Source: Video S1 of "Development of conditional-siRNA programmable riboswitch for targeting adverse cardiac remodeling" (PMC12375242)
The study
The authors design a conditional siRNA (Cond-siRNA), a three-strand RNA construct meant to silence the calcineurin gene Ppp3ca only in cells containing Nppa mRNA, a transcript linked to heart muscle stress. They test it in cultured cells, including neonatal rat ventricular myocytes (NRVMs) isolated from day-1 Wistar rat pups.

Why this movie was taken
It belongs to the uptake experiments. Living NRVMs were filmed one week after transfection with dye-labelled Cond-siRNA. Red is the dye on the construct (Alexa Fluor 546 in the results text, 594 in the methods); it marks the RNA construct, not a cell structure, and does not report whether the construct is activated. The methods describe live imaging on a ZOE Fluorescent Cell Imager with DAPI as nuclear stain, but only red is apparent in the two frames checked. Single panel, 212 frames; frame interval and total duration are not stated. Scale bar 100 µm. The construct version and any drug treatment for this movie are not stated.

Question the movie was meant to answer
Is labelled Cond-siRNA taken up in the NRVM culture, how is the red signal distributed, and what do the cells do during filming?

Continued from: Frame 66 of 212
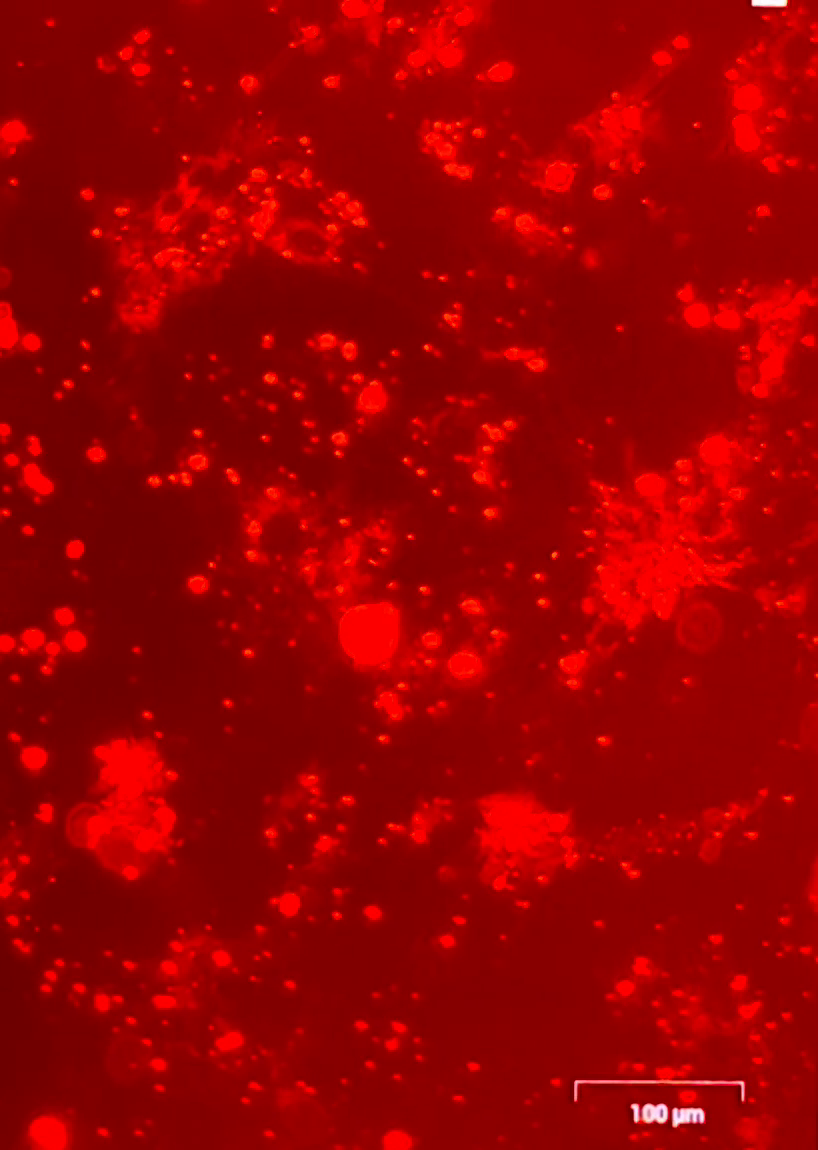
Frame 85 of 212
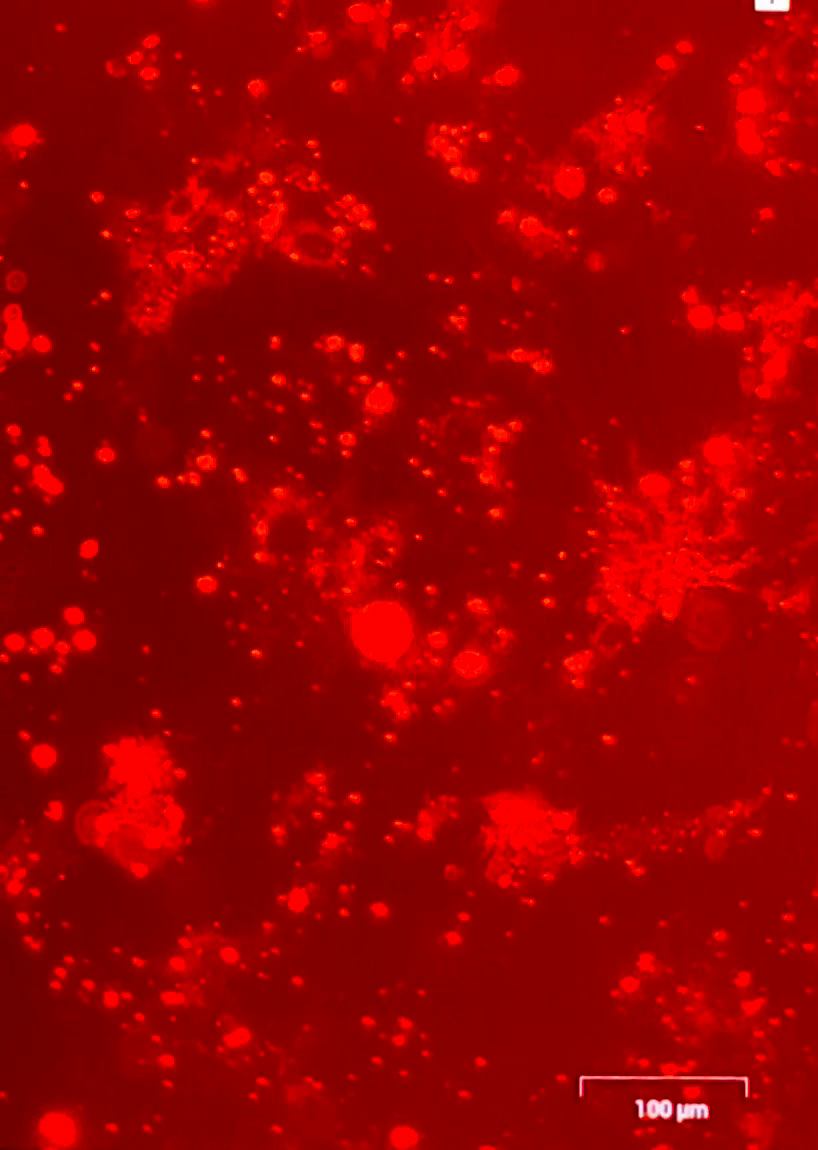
The loosely held bodies keep drifting over the anchored label at a nearly steady pace. Relative to adjacent puncta, the large smooth sphere and the faint ring-shaped body beside the spiky clump advance about 4-5 µm and the isolated round body left of the sphere about 3 µm, without recoil. The round body in the upper part of the culture advances about 3-4 µm toward its close neighbour but angles slightly across the others' heading, so the flow is probably not the same everywhere. A drifting focus is an unlikely cause, because the anchored puncta stay equally sharp and in place.

The sphere has almost hidden its small bright neighbour, and their combined outline is now nearly circular. The neighbour is not pushed ahead, so the sphere is probably passing above it, not engulfing it.

The label around dark ovals and in the spiky clump again shows no resolvable contraction or vesicle transport. Steady one-way motion elsewhere says nothing about beating, and uptake remains plausible but unproven.

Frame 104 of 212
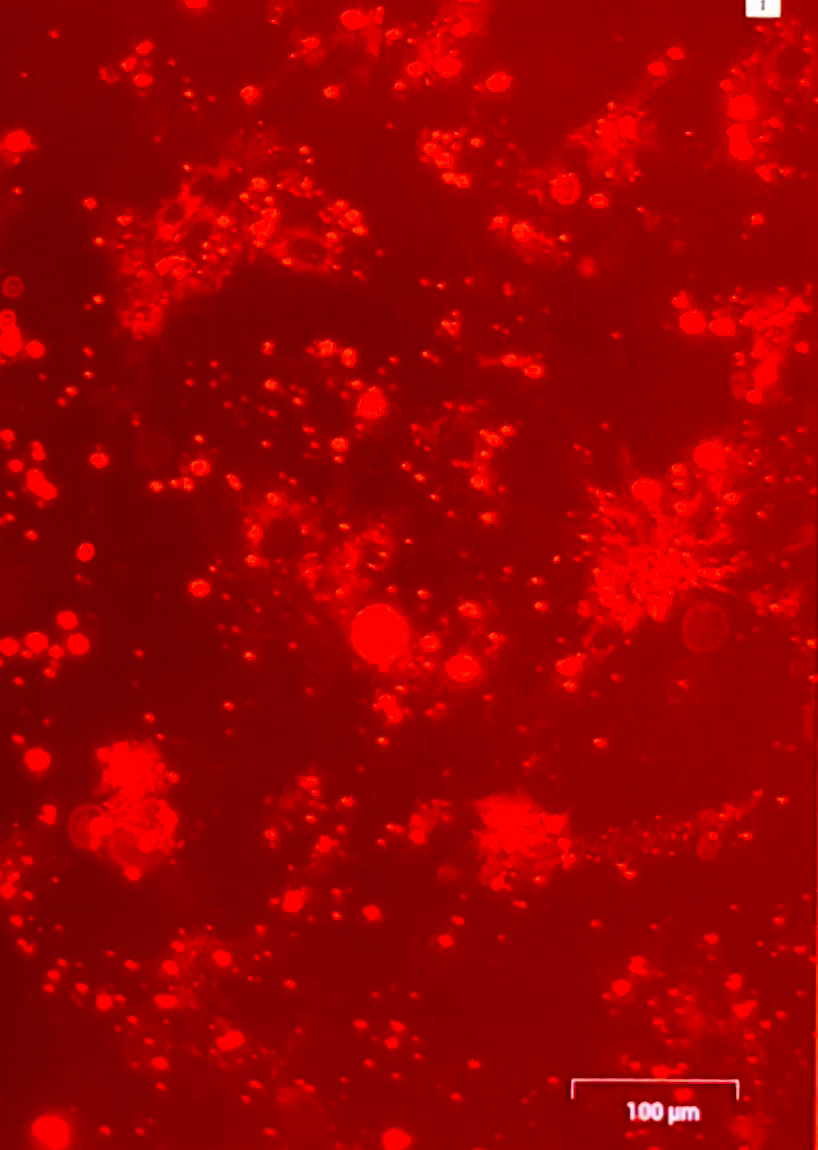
The rounded bodies keep shifting one way over the anchored label, and some change their look as they go. Relative to neighbouring puncta, the large smooth sphere, the isolated round body to its left, the faint ring-shaped body beside the spiky clump and the upper round body each advance roughly 2-4 µm. The ring-shaped body abruptly gains a clearer rim at one renewal of the picture, and the upper body shows a brighter rim around a mottled interior. Both have looked mottled or rimmed before, so this is not a lasting change.

The anchored puncta stay as sharp as before, so the focus has not drifted. The rounded bodies themselves may be tumbling or rising and falling slightly in the medium, which would fit flow; compression of faint detail may add to it. Sharper rims need not mean label moving to a cell surface.

The puncta around the dark ovals still show no coordinated pull and recoil and no resolvable transport, which fits stable vesicle-held label without proving it.

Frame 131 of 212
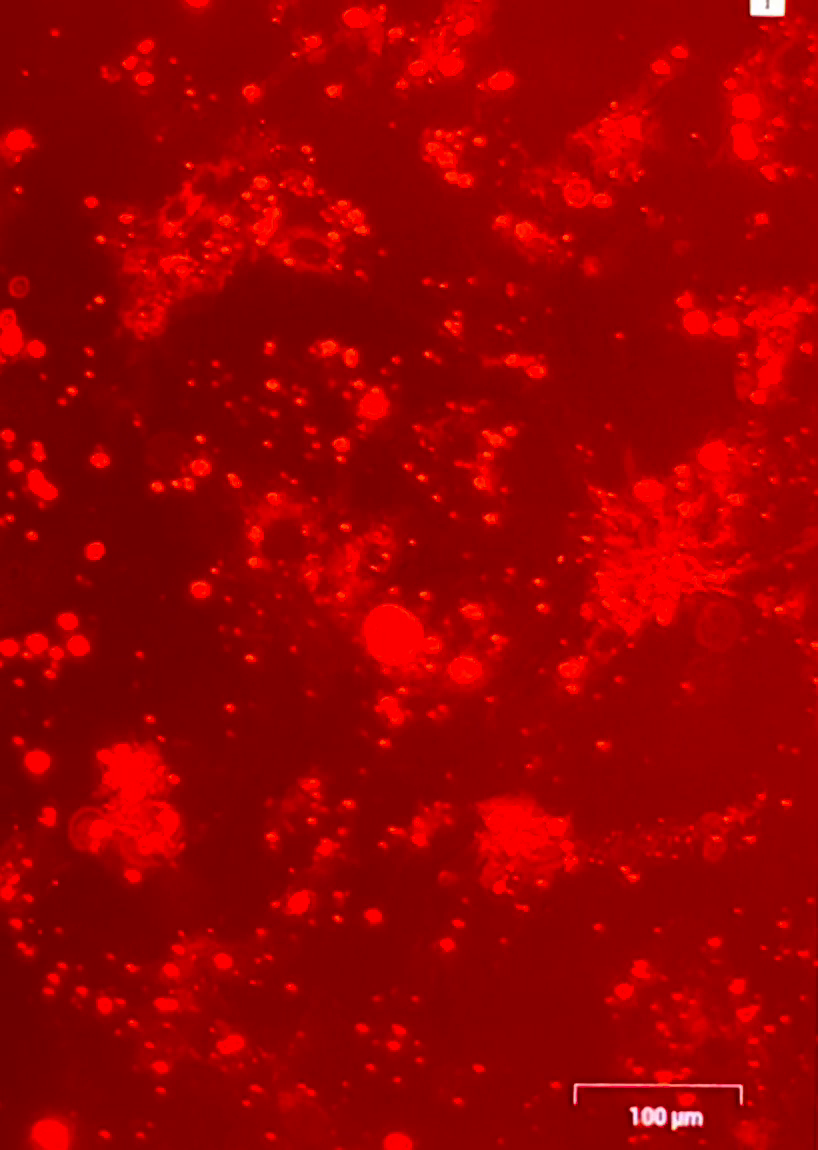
The loosely held bodies keep being carried one way over the anchored layer, most likely by slow flow in the medium. Relative to adjacent puncta, the large smooth sphere and the ring-shaped body beside the spiky clump advance about 7 µm, and the isolated round body left of the sphere and the upper round body about 5 µm, without recoil. The upper body now touches its close neighbour, which is not pushed. A large pale shell-like body is also crossing the ragged clump at the lower left: its trailing rim slides across the clump's near edge while the clump and the smaller ring anchored beside it stay still.

The sphere's outline is now oval, mainly because its leading edge has met anchored label; its hidden neighbour may add slightly on the trailing side. Overlap explains this shape without cell deformation.

Around the dark ovals, the label shows no resolvable contraction or transport. It resists the presumed flow, as vesicle-held or firmly stuck label would, so uptake remains plausible but unproven.

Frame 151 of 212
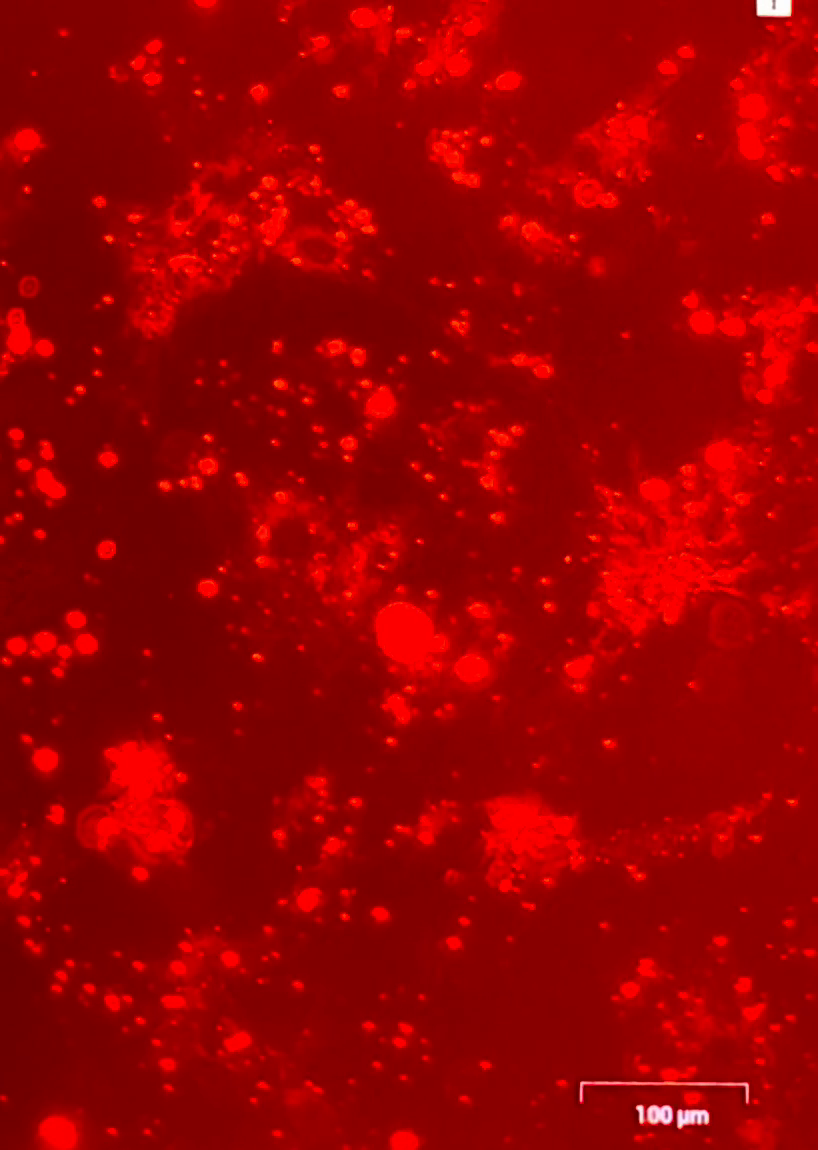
The medium still seems to be carrying loosely held bodies over an anchored layer. Relative to nearby puncta, the large smooth sphere, the isolated round body to its left, the ring-shaped body beside the spiky clump and the round body in the upper part of the culture each advance about 2-4 µm, without recoil. The large pale shell crossing the lower-left clump moves with them, and its leading rim begins to show on the clump's far side. Small bright specks about 5 µm across go the same way but cover 1 µm or less. Flow past a surface is slower close to it, so taller bodies should travel faster; that ordering favours passive carriage over crawling, where each cell would set its own speed and heading.

The upper body now slightly overlaps its close neighbour without pushing it, and the sphere closes on label at its leading edge without displacing it, as expected if both ride above the layer. The sphere stays oval, so its outline gives no new sign of the buried neighbour re-emerging.

The label around the dark ovals and in the ragged clumps shows no coordinated pull and recoil and no resolvable transport. The drift therefore says little about myocyte activity, and uptake is still not proven.

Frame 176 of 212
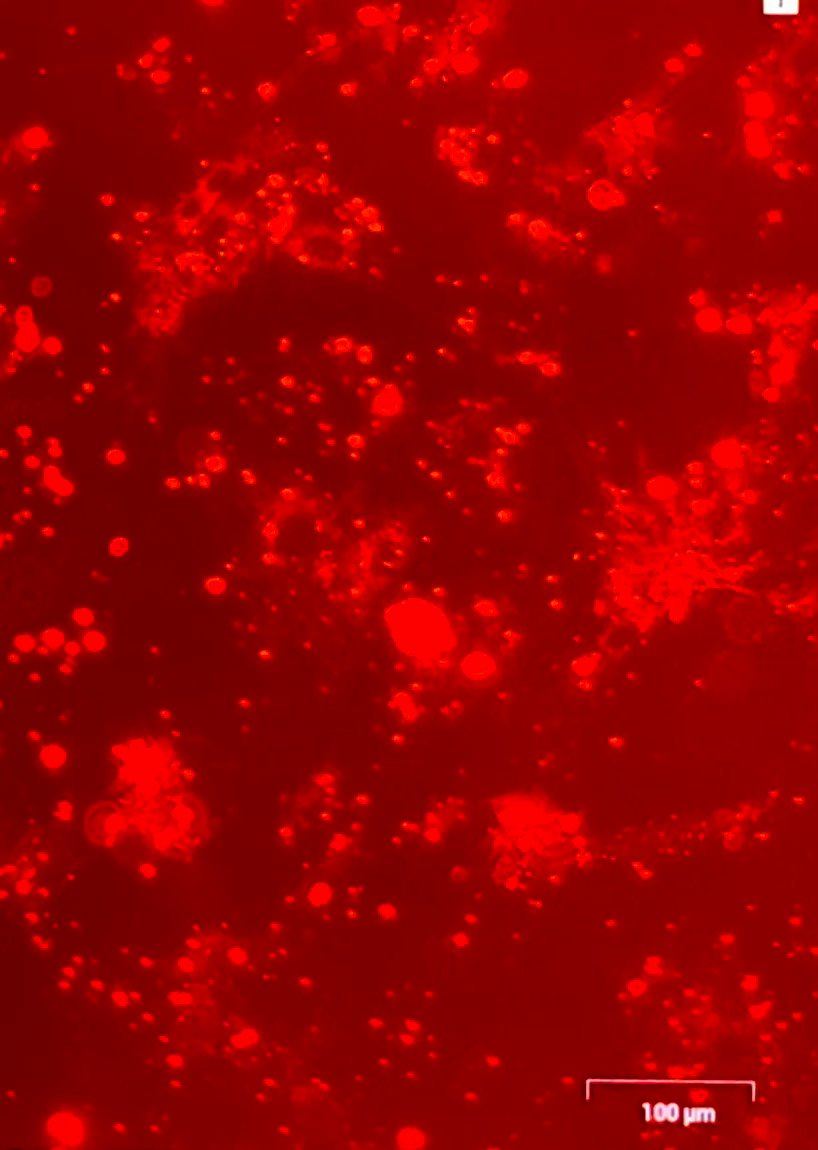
The loosely held bodies are still being carried over the attached layer, probably by the same slow flow. Relative to adjacent puncta, the large smooth sphere and the round body in the upper part of the culture advance about 5 µm, the ring-shaped body beside the spiky clump about 6 µm and the isolated round body left of the sphere about 3 µm, all without recoil. The pale shell crossing the lower-left clump now protrudes from its far side, while the clump and the ring on its near side stay put. A small pale ring near the left edge moves too, while rounded bodies of similar size clustered below it stay fixed. Roundness alone therefore does not predict mobility; attachment or height in the medium probably does.

The upper body now largely overlaps its neighbour, and the sphere merges with label at its leading edge, so its lopsided outline probably reflects overlap, not cell deformation or fusion.

Label around the dark ovals and in the spiky clump shows no coordinated pull or resolvable transport. This fits slow or stationary vesicles, but does not exclude label stuck outside cells, and gives no sign of beating.

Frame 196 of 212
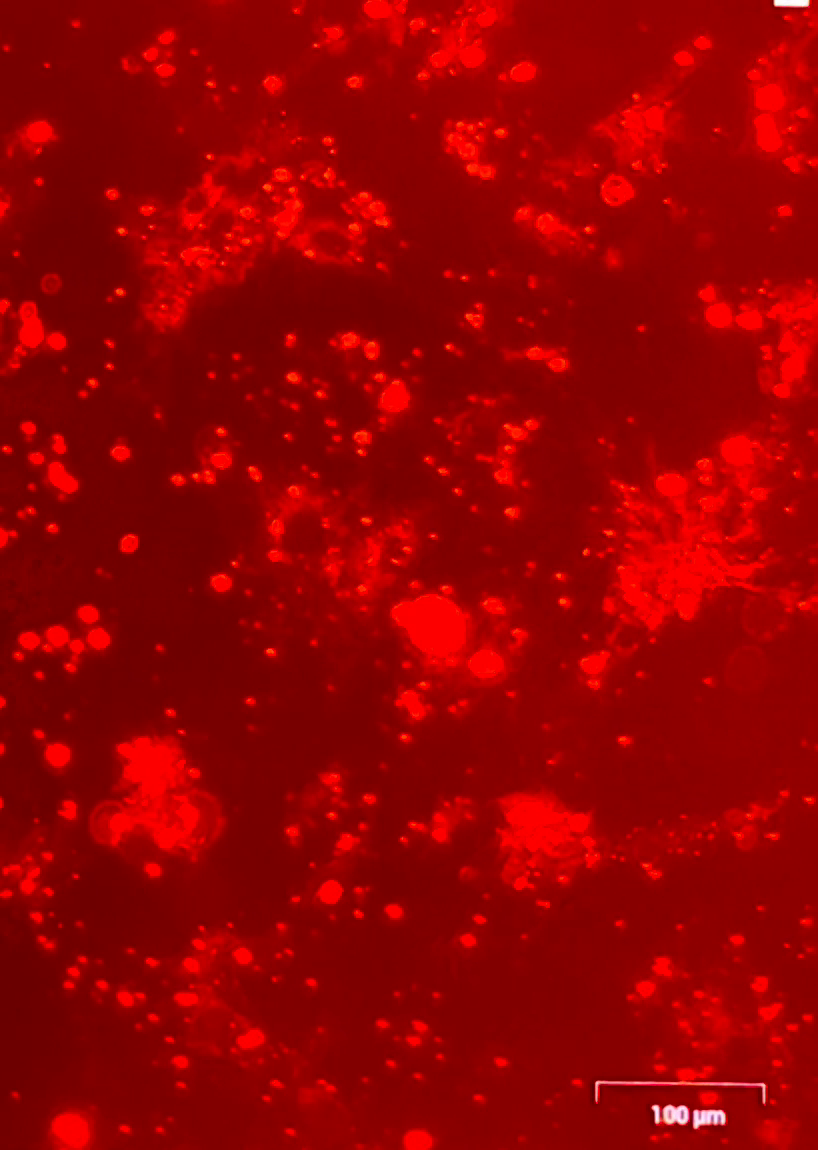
The large smooth sphere now appears to be leaving its small bright neighbour behind, which supports passive carriage over attached material. A shoulder emerges gradually on the sphere's trailing side and keeps its place among the anchored puncta, while the sphere advances about 4-5 µm. The simplest reading is that the hidden neighbour survived beneath it, so engulfment or fusion is now unlikely, although a trailing bleb on a dying cell could look similar.

The upper round body has likewise come almost fully over its neighbour, so the pair now reads as nearly one rimmed disc. It and the isolated round body left of the sphere advance about 3 µm relative to adjacent label and the ring-shaped body beside the spiky clump about 5 µm, all without recoil. The pale shell on the lower-left clump emerges further on the far side of that clump, which is not dragged along.

Around the dark ovals and in the spiky clump, the label shows no coordinated pull or resolvable transport. It is firmly held, as vesicles in attached cells could be, but uptake and beating remain unproven.

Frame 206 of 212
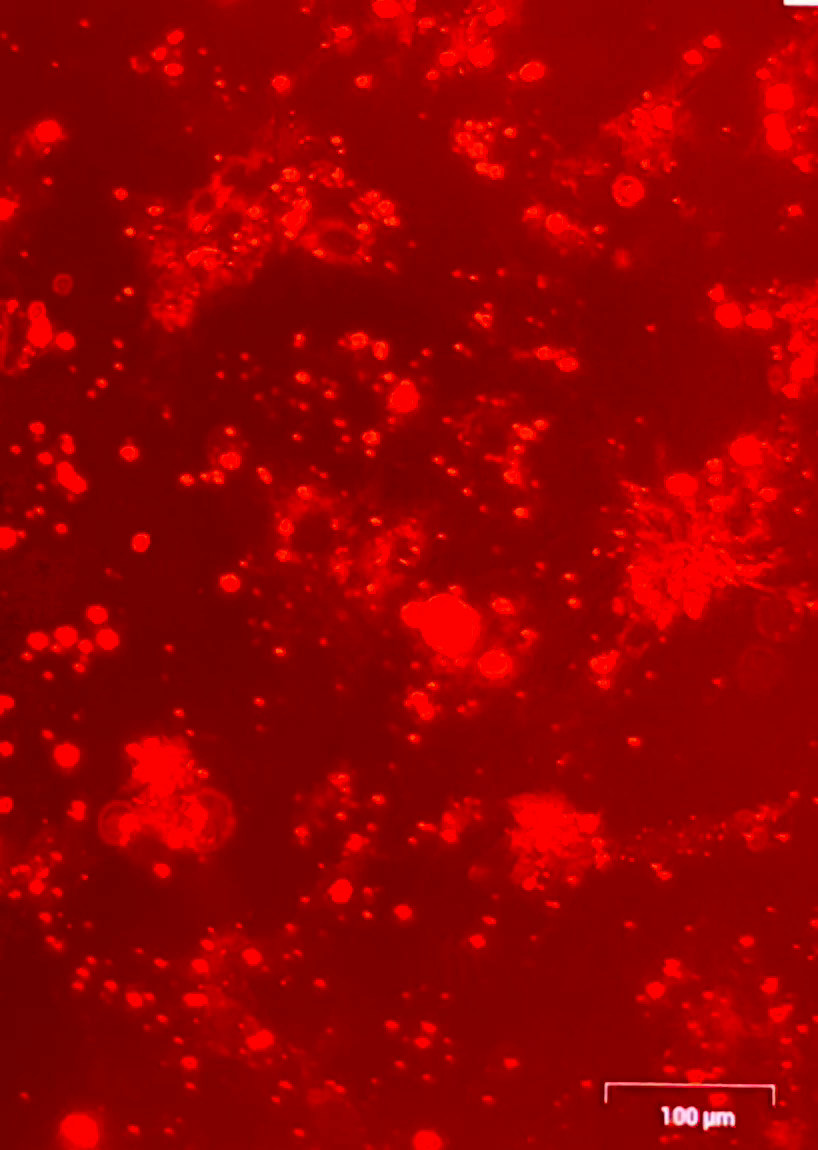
The loosely held bodies keep sliding over the attached layer at about their earlier pace, which still fits passive carriage by slow flow. Relative to adjacent puncta, the large smooth sphere gains about 2.5 µm, the faint ring-shaped body beside the spiky clump about 2 µm, and the isolated round body left of the sphere and the upper round body about 1.5-2 µm. They continue the same headings without recoil.

On the sphere's trailing side, the shoulder becomes a more distinct knob because it stays with the anchored puncta as the sphere moves on. That strengthens the case for a separate, attached neighbour uncovered from beneath; a bleb would probably have travelled with the sphere.

Label around the dark ovals and in the spiky clump shows no shared pull or resolvable transport. Stable vesicles in attached cells remain a plausible home for it, but neither internalisation nor myocyte beating is demonstrated.

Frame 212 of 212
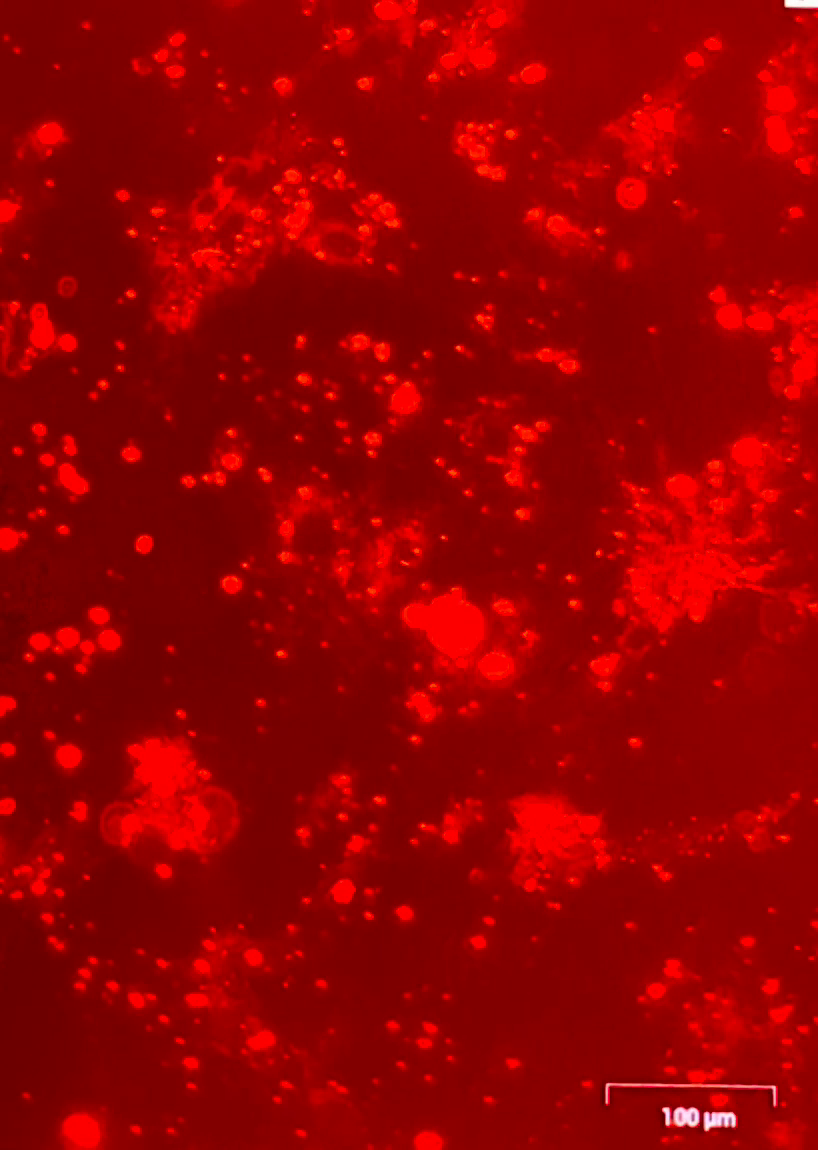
The slow carriage of loosely held bodies over the anchored layer continues to the end of the movie. Relative to adjacent puncta, the large smooth sphere advances about 2 µm, the upper round body and the ring-shaped body beside the spiky clump about 1.5 µm, and the isolated round body left of the sphere about 1 µm, again without recoil. The trailing knob stays with the anchored label as the notch beside it deepens, which further favours an uncovered neighbour over a bleb. The moving bodies could be rounded, dying cells, label-bearing aggregates or lipid-rich droplets.

The label around the dark ovals remains punctate, with no shared pull and recoil and no resolvable transport. Retention in endosomes and lysosomes is therefore plausible, but uptake into myocytes is not proven. No beating was resolved: a local shortening of about 2% should have shown up, but weaker contractions, or a beat falling between the roughly twenty renewed pictures, could have been missed. The signal cannot show whether Nppa mRNA opened the construct.

